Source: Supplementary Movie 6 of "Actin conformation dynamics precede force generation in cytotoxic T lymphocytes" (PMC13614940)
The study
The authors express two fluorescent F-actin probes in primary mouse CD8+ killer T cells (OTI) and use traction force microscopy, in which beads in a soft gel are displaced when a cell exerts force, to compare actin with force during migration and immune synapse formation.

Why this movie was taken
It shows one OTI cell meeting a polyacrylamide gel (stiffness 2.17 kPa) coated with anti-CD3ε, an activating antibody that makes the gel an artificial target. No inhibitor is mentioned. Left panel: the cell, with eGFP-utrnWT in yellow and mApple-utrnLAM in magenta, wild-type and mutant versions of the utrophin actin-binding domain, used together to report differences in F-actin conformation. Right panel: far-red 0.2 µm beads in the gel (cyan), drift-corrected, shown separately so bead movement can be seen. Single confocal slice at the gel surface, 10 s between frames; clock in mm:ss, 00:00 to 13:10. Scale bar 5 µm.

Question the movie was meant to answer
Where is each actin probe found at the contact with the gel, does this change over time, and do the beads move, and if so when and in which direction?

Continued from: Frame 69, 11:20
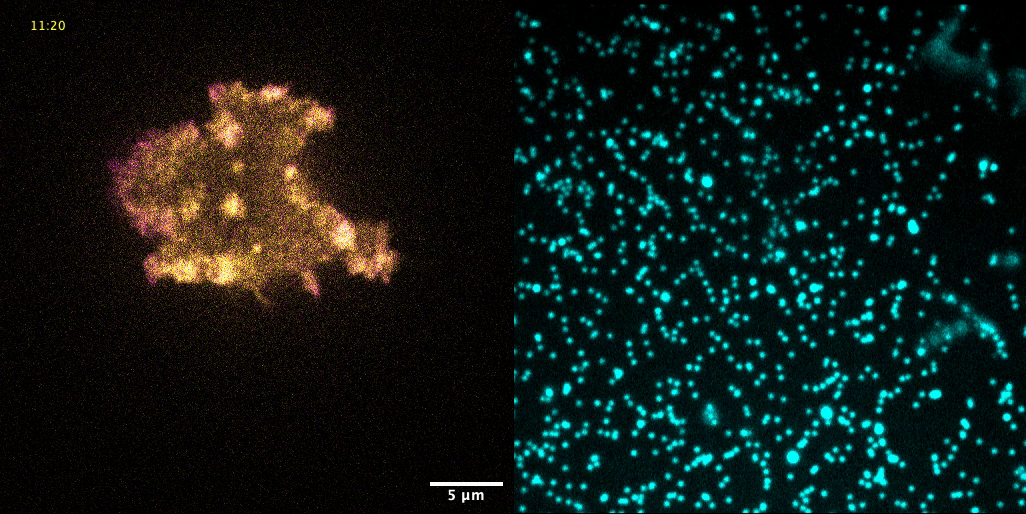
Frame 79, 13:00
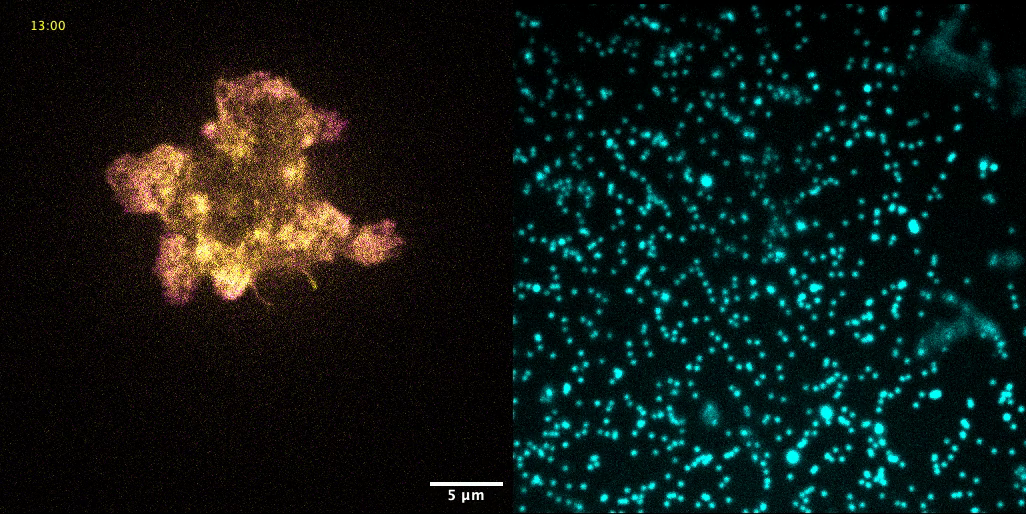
The synapse has gone from a broken ring to a star of separate lobes around a cleared body, each advancing and retracting on its own cycle. The far-arc lobe's utrnLAM-rich front advances slightly until 11:50, then draws in and becomes narrow and utrnWT-rich by 12:20. UtrnLAM returns at its pointed tip by 12:40, and by 13:00 the lobe has broadened again. The lobe at its other end shows a utrnLAM cap at 12:30–12:40, but by 13:00 a different corner protrudes. Brief bursts of branched assembly probably alternate with compaction.

On the condensed side, patches join by 12:30 into an arched band carrying both probes. It loosens by 13:00 as a new utrnLAM-rich lobe extends from one end. A stubby projection thins into a utrnWT-rich thread, probably a retraction fibre, as nearby edge withdraws.

The central focus stays in place until 12:50 and is lost by 13:00, so it lasted nearly two minutes and such foci need not flow inward. Beads still lie about 0.09 µm nearer the centre, mostly under the lobes. The pull has more than halved since its peak although utrnWT remains abundant, so utrnWT level does not simply report force.

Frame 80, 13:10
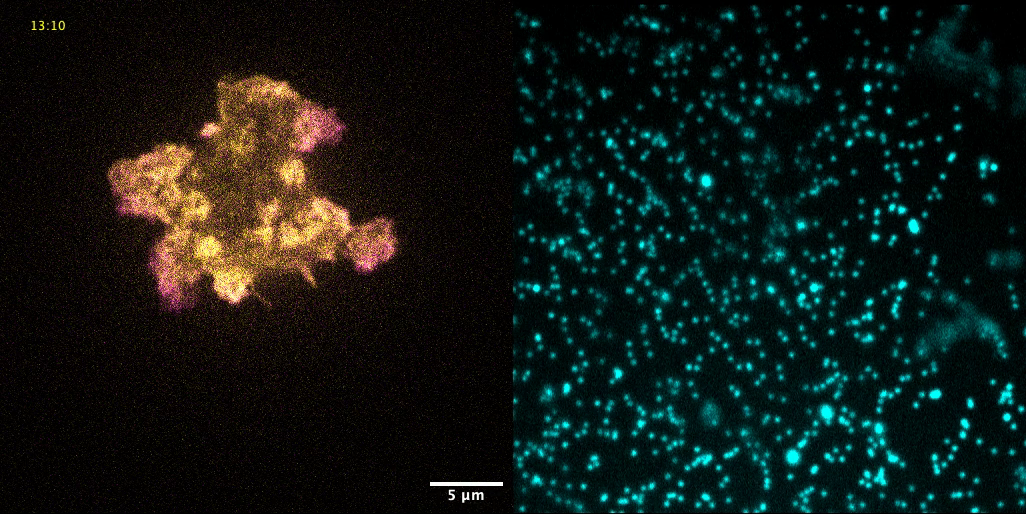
The synapse keeps its star shape to the end, with protrusion restarting at some tips as actin condenses between them. At one corner of the far-arc lobe, a small utrnLAM tip becomes a wedge about 3 µm across. The wedge's point has not advanced, so within 10 s network has been built, or has changed conformation, in edge that already existed. The rest of that rim thins, draws in slightly and shifts toward utrnWT. On the condensed side, the end lobe's utrnLAM-rich edge pushes out about 0.5 µm, while the pointed outlying lobe rounds up.

Behind these lobes, the arched band breaks into rounder utrnWT-rich foci, probably through local compaction. The thread's tip holds still, consistent with an anchored retraction fibre, but it now carries both probes, so its earlier utrnWT bias was not stable.

Beads under the contact remain about 0.08 µm nearer its centre than at the start, so the cell still pulls, but weakly. Across the movie, utrnLAM tends to mark advancing edge and utrnWT condensed or withdrawing actin, while the gel is drawn inward under both.

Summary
The killer T cell treats anti-CD3ε gel as a target: CD3 signalling probably drives branched actin assembly that spreads the contact, and the cell then pulls the gel inward. It probed the gel until about 00:50, spread into a roughly 10 µm F-actin ring by 01:20, and cleared its centre. Lobes taking turns widened it to about 20 × 19 µm by 05:00. UtrnLAM led this spreading; from 03:40 utrnWT built up where edge stalled, as traction rose. By 06:50 the synapse was two-sided, with a utrnLAM-rich arc still repairing notches and a cleft side condensing into utrnWT-rich actin. Traction peaked near 07:10. After 08:20 the condensed side fragmented, by 10:00 so had the arc, and the gel partly relaxed. Until 13:10 the star-shaped contact cycled between protruding and condensing lobes. Probably new network forms at the edge while older actin flows inward, is compacted by myosin or is dismantled; the movie tests neither myosin nor Arp2/3, and it shows no granule release or killing.

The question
UtrnLAM marks the advancing rim (05:00), as it marks the leading edge of migrating neutrophils (PMC7688639). UtrnWT lies inside it, then dominates condensed edge (06:50) and most lobes (10:00). UtrnWT signal rises more than threefold between 03:20 and 07:40, and utrnLAM returns at protruding tips (13:10), so bleaching alone cannot explain the shift.

Beads do move, toward the contact's centre from all sides. There is no displacement during first spreading, about 0.02 µm at 03:20, 0.14 µm at 05:00 and a peak of 0.21 µm at 07:10 (some beads 0.38 µm). It falls to 0.12 µm at 10:00 and 0.08 µm at 13:10, while beads far from the cell stay within about 0.01–0.02 µm. The companion traction map agrees in timing and place, ending as patches at three lobes. Traction and utrnWT rise together, but traction later more than halves while utrnWT stays high, and the gel moves under utrnLAM-rich and utrnWT-rich edge alike. Neither probe is therefore a simple force marker.

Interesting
1. The synapse repairs notches by building utrnLAM-rich sheet ahead of the old rim, leaving an F-actin fragment inside (06:20–06:50). Gaps may locally trigger assembly. I am confident of the sequence, less of the cause. Imaging Arp2/3 with actin photobleaching, then acutely inhibiting Arp2/3, would test it.

2. The cell makes F-actin foci in its cleared centre, one widening to a ring by 09:10 and closing by 09:50, another lasting from 11:00 to 12:50. They could be podosome-like protrusions or endocytic cups. Their existence is clear, their identity is not. Fast z-stacks with WASP, clathrin and membrane markers, plus a degranulation reporter, would separate these.

3. Beads beneath the centre blur from about 03:30, most at 07:10, then partly recover, in step with the inward pull. When focus drops into the gel (06:50, 11:00–11:20) they regain sharpness, so the cell probably presses the gel down at its centre while pulling inward at its edge. The timing is clear; my confidence in the direction is moderate. At B cell synapses, central vertical displacement accompanies peripheral pulling (PMC6599028). Three-dimensional traction microscopy, with a reference taken after removing the cell and with myosin II inhibited, would test this.

